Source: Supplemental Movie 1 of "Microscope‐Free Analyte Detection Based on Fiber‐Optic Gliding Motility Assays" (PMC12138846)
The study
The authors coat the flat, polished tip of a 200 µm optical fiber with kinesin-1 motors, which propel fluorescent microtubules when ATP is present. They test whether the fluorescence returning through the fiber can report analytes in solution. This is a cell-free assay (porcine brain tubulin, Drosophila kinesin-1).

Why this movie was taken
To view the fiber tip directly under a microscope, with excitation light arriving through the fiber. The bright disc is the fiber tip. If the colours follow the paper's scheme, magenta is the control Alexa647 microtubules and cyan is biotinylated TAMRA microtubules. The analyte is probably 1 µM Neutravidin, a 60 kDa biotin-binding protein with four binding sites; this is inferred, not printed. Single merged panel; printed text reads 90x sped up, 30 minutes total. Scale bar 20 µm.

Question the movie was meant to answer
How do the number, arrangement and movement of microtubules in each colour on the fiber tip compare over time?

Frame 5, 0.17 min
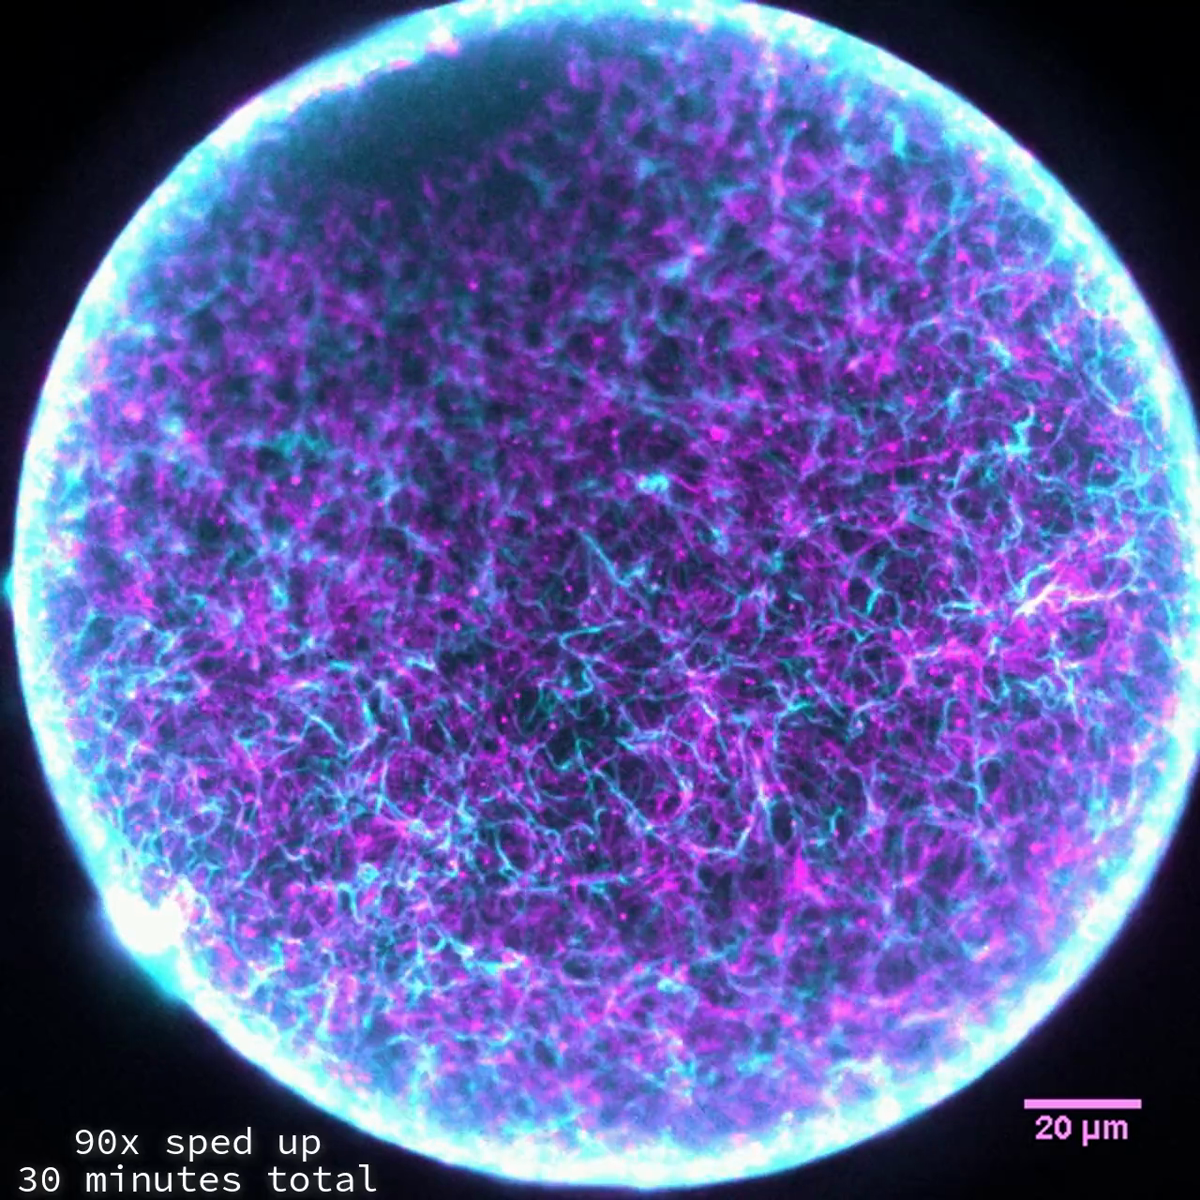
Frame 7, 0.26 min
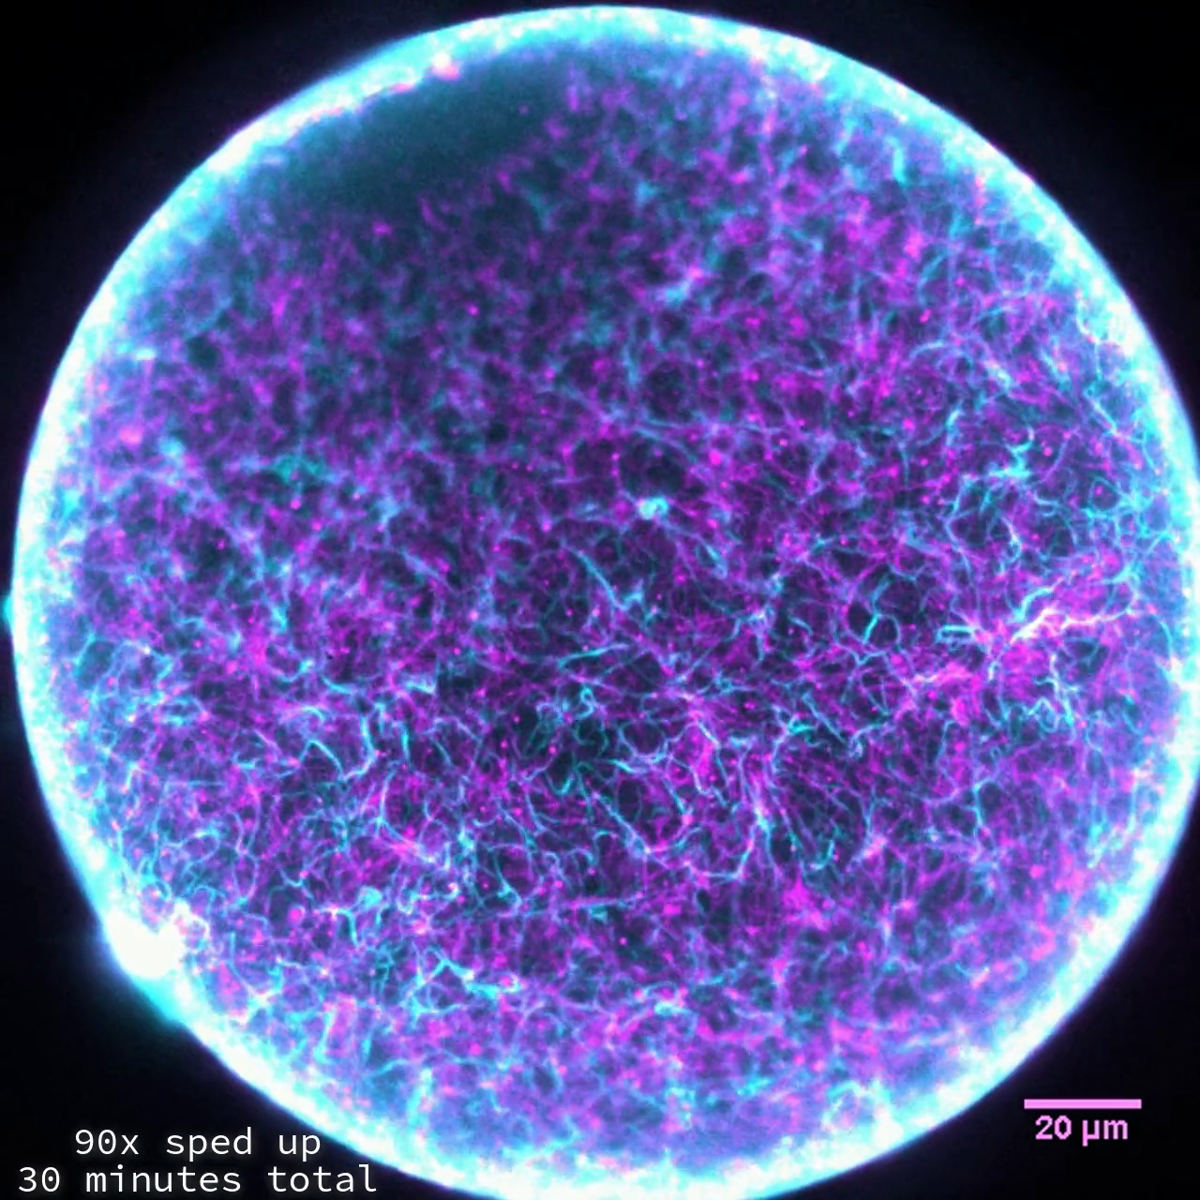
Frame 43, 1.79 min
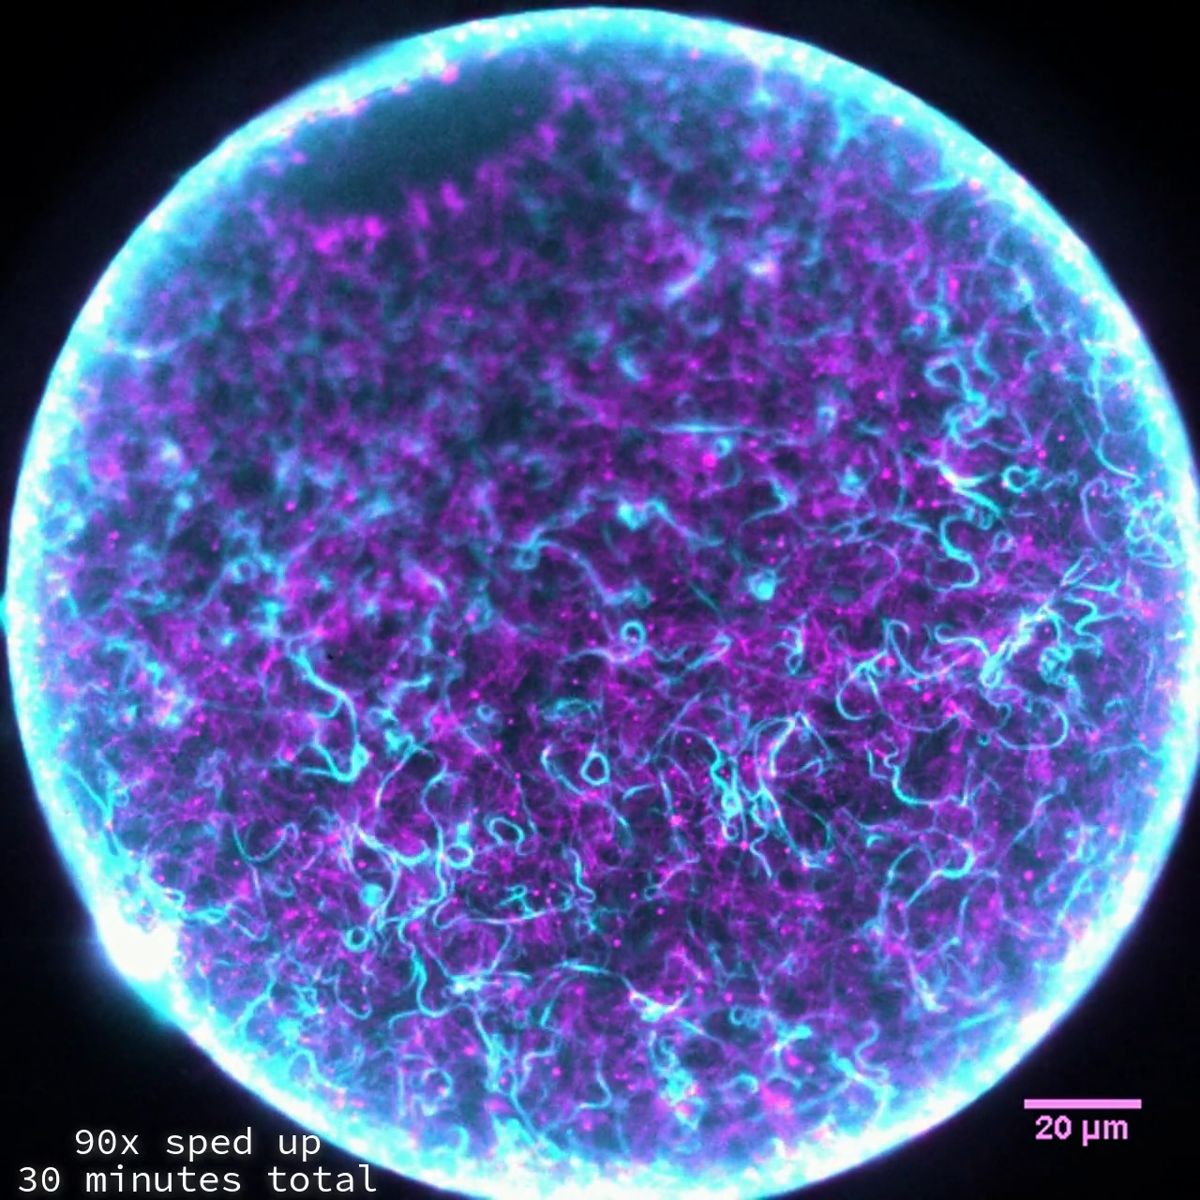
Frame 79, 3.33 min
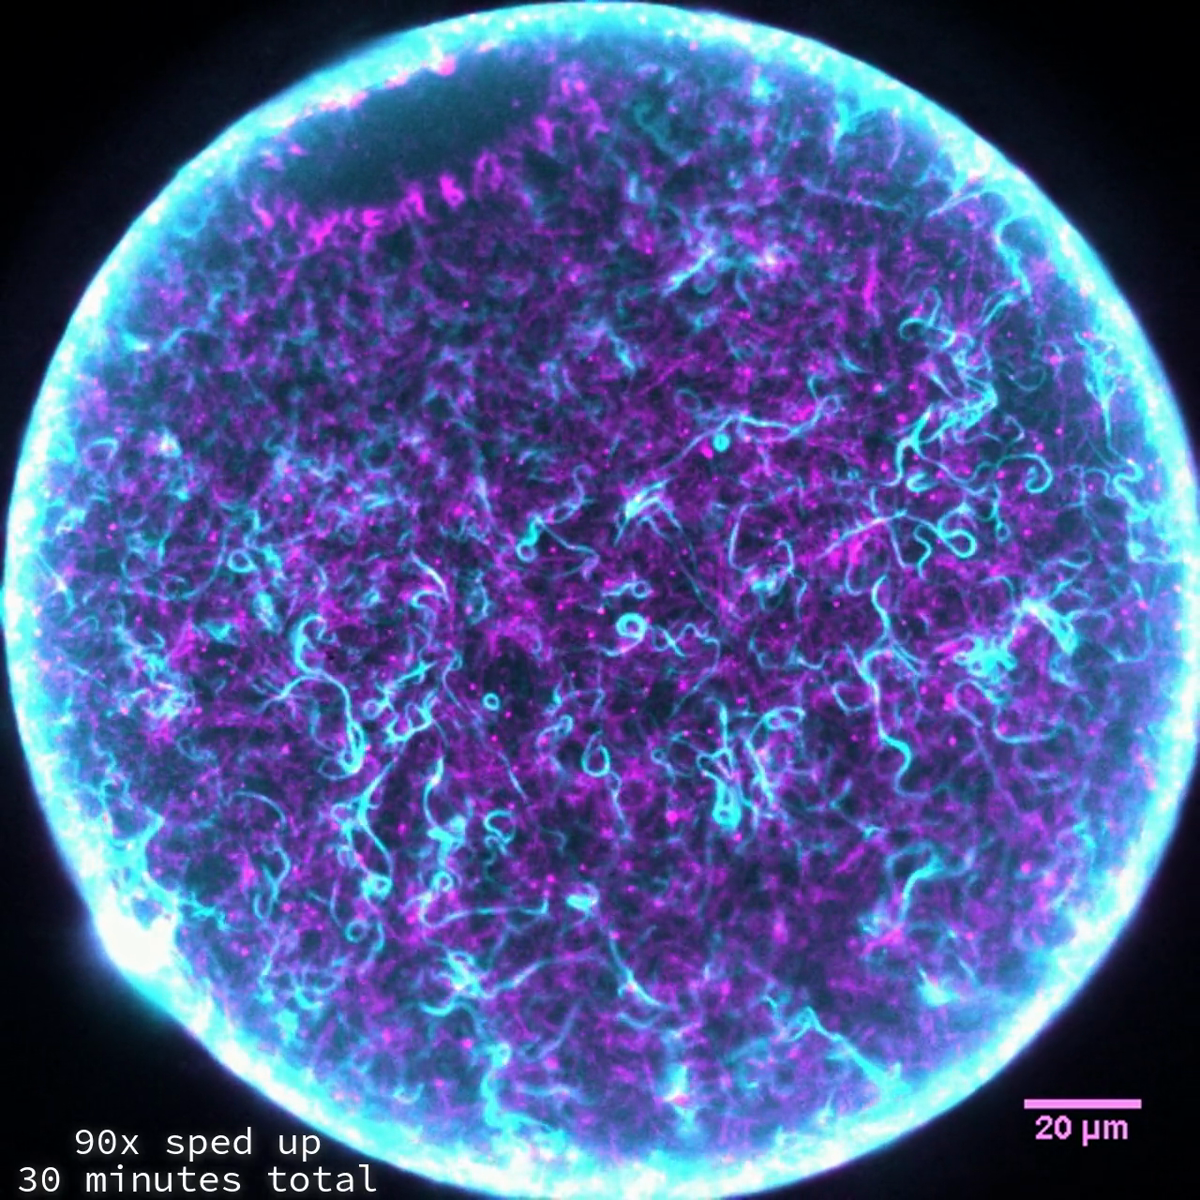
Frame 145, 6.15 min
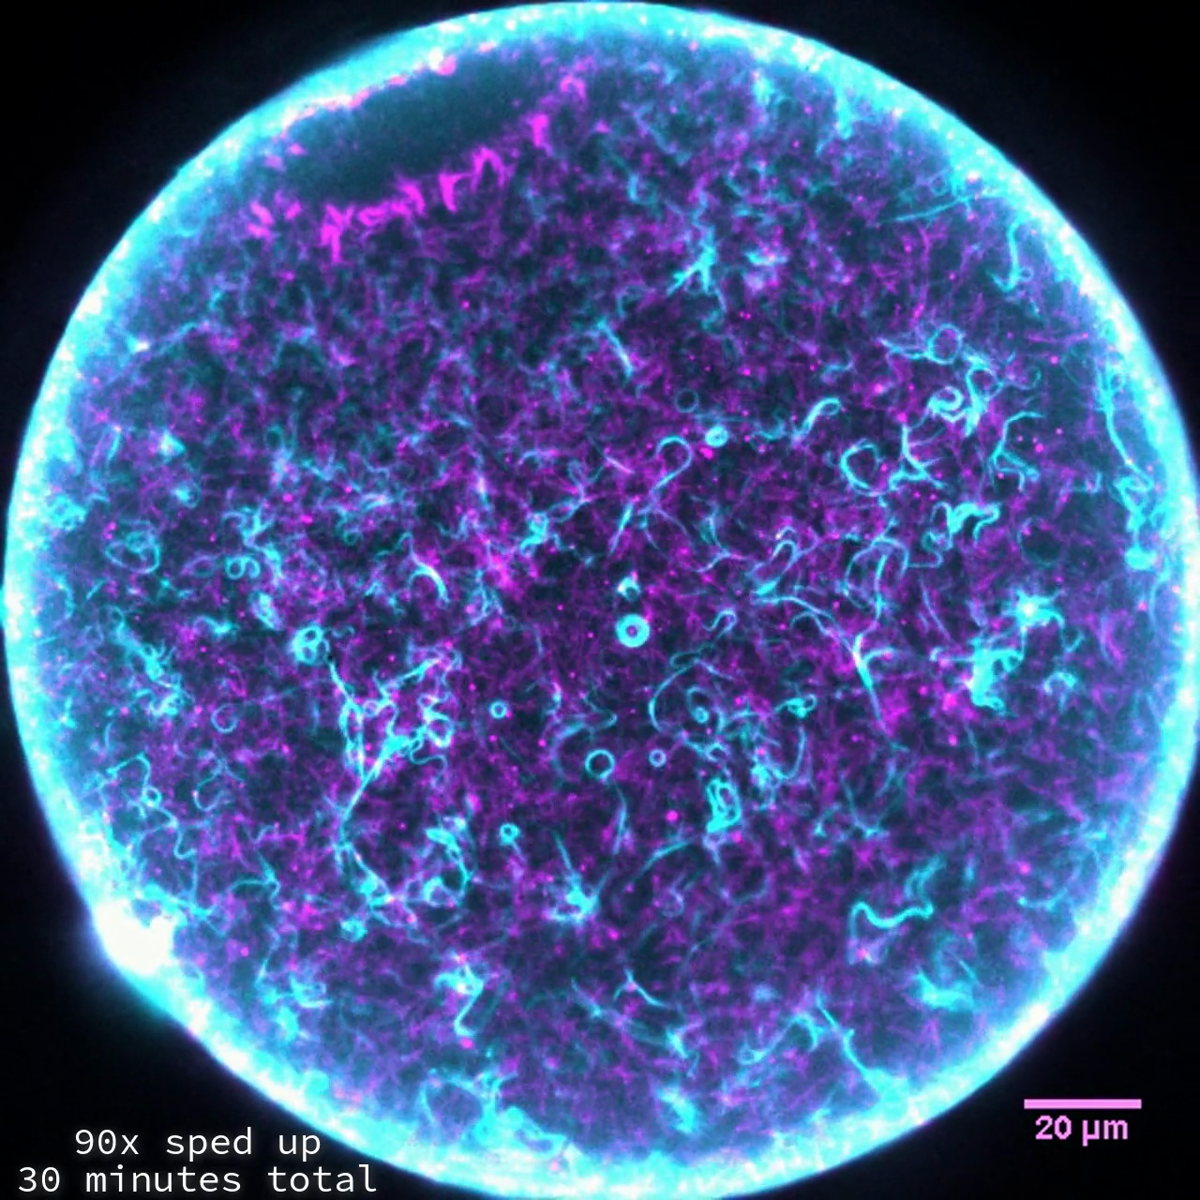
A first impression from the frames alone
A motor-free edge sorts the two populations by mobility and could serve as a built-in motility readout. Frames: small Alexa647 tufts are visible along the border within the first minute and brighten until about 14 min, with very little TAMRA among them although both populations started as a shared mesh. Inference: only filaments that still glide can travel to the edge and stall there, while held TAMRA cannot, so border enrichment would integrate gliding flux over time. The near-exclusion of TAMRA from the start suggests the sensor was impaired before large clumps formed. A collecting edge might report motility without tracking filaments, which is close to the aim of the study. Unequal labelling or affinity of the two filament types for that surface could also cause the sorting.

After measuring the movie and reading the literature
Moving filaments pile up around temporary bare patches
In both movies of the fiber tip, control filaments pile up around a bare patch at the rim; the patch later opens again and filaments enter it, so it is probably a temporary obstruction rather than a motor-free surface, and whether it sorts filaments by mobility is only weakly supported.

What could not be tested comes first: there is no two-colour movie without Neutravidin, none without ATP, no dye swap and no measurement of the gap. The cause of the colour difference is therefore open.

The pile-up itself is real. Around one bare patch at the fiber rim, Alexa647 microtubules build into bright radial tufts: signal in the first 8 um rises from 44 to 141 in 13.7 min while mesh 16-30 um away falls from 75 to 51 and the interior stays flat. Alexa rises in 13 of 13 border sectors; TAMRA does not. The Alexa-only, no-analyte movie shows the same at its one patch, 78 to 157 in 3.8 min.

Gliding in and stalling fits the tufts: Alexa mesh nearby rearranges within half a minute (31 s correlation 0.37), while the tufts are nearly static. Sorting by mobility is less secure. TAMRA near the patch appears held (0.88), but a box without visible TAMRA gives 0.83 from background alone, and in-focus TAMRA farther away still moved at first (0.51), slowing over minutes. Nor did the two colours start as a shared mesh at the border: TAMRA texture was at the interior floor in the first half minute. Alexa was sparse there too in frame 1, then moved in. TAMRA may have been held outside, or never loaded.

The 'motor-free edge' fares worst. In the Alexa-only movie the patch cleared after a 6 um image jump, filled to mesh density, and held moving filaments. In the two-colour movie the tufts spread after a similar jump at 14.4 min, and the patch closed near 18.9 min and partly re-formed. A reversible obstruction fits better. Contact between a tilted fiber edge and the coverslip is my inference: both patches lie at the rim, in or beside the blurriest sector. Against it, several earlier jumps left the patches in place, and closure in the two-colour movie lagged the large jump by 4 min. A bubble remains possible.

As a readout, border gain per unit mesh signal fell about fourfold and unevenly, and the build-up ended after a jump in both movies.

The paper describes neither patch nor tufts, though Figure 2C shows the dark patch at time zero. Concentrating motor-driven filaments at a detector is an established idea. What is left is an unreported, probably handling-related local effect in two movies, and a caution: such a patch may locally delay filament loss from the tip.

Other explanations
1. Fixed motor-free patch (first reader). For: sharp border, no filaments inside for 14 min in the main movie. Against: filaments populate and move in the cleared patch in 1 of 1 other movie; the main patch closes and re-forms. A different kind of patch in the two movies cannot be excluded. 0.15.
2. Trapped air bubble at the rim. For: smooth outline that can shrink; earlier jumps did not remove it. Against: re-forming in nearly the same place after closing, and motors would have to survive it. 0.3 (one form of reversible obstruction).
3. TAMRA absent near the patch by loading, not by immobility. For: TAMRA texture at floor from the first usable frames and low even 8-16 um away; in-focus TAMRA farther away still moved at first (31 s correlation 0.51 against 0.40 for Alexa), so it was not all held; near-patch TAMRA correlation is inflated by static background. Against: Alexa was also sparse in the strip at frame 1 and moved in; a TAMRA strand beside it stays in place throughout. 0.4 as main cause of the colour difference.
4. Dye or filament affinity for the border. For: no dye swap. Against: Alexa alone also piles up, and disperses when the patch clears. 0.1.
5. Display, focus or bleaching artefact. Against: opposite trends in border and mesh, flat interior; the paper reports 1.5% loss in 30 min without ATP. Under 0.03 for the pile-up.

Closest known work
PMC12138846 (opened, source): same movies; edge loss and bundling reported; patch and pile-up are not.
PMC3660291 (nearest other paper, opened by keyword passages): motor-driven detection; cites earlier work guiding filament shuttles to concentrate analyte at a detector site. Same idea of motility-driven concentration. It differs in using actomyosin and planned, fabricated devices. What is left as new is only the unplanned, reversible pile-up around a bare patch on a fiber tip, with one filament population absent from it.
PMC12100704 (opened by keyword passages): gliding-speed detection by roadblock; cites the fiber-tip decay as an alternative readout; the passages returned describe no collecting border.
PMC12564213 and PMC5175155: seen only as search results, not opened.

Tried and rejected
- First mobility correlation was invalid: it correlated neighbouring pixel rows, not frames. Replaced by a check.
- The near-patch TAMRA correlation (0.88) was first taken as immobility; the TAMRA-free border box gives 0.83, so it is weak evidence.
- Simple flux integration: gain per mesh signal is not constant.
- Jumps as sufficient cause of clearing: rejected, since earlier jumps left the patch in place.
- TAMRA entry when the patch opened: interior green stayed 76-79 while red rose to 117; no entry seen.
- Circle fits were noisy because the disc is clipped; the main movie was registered locally.
- Nine literature searches gave no matching border accumulation; the index is limited, so absence there is weak.

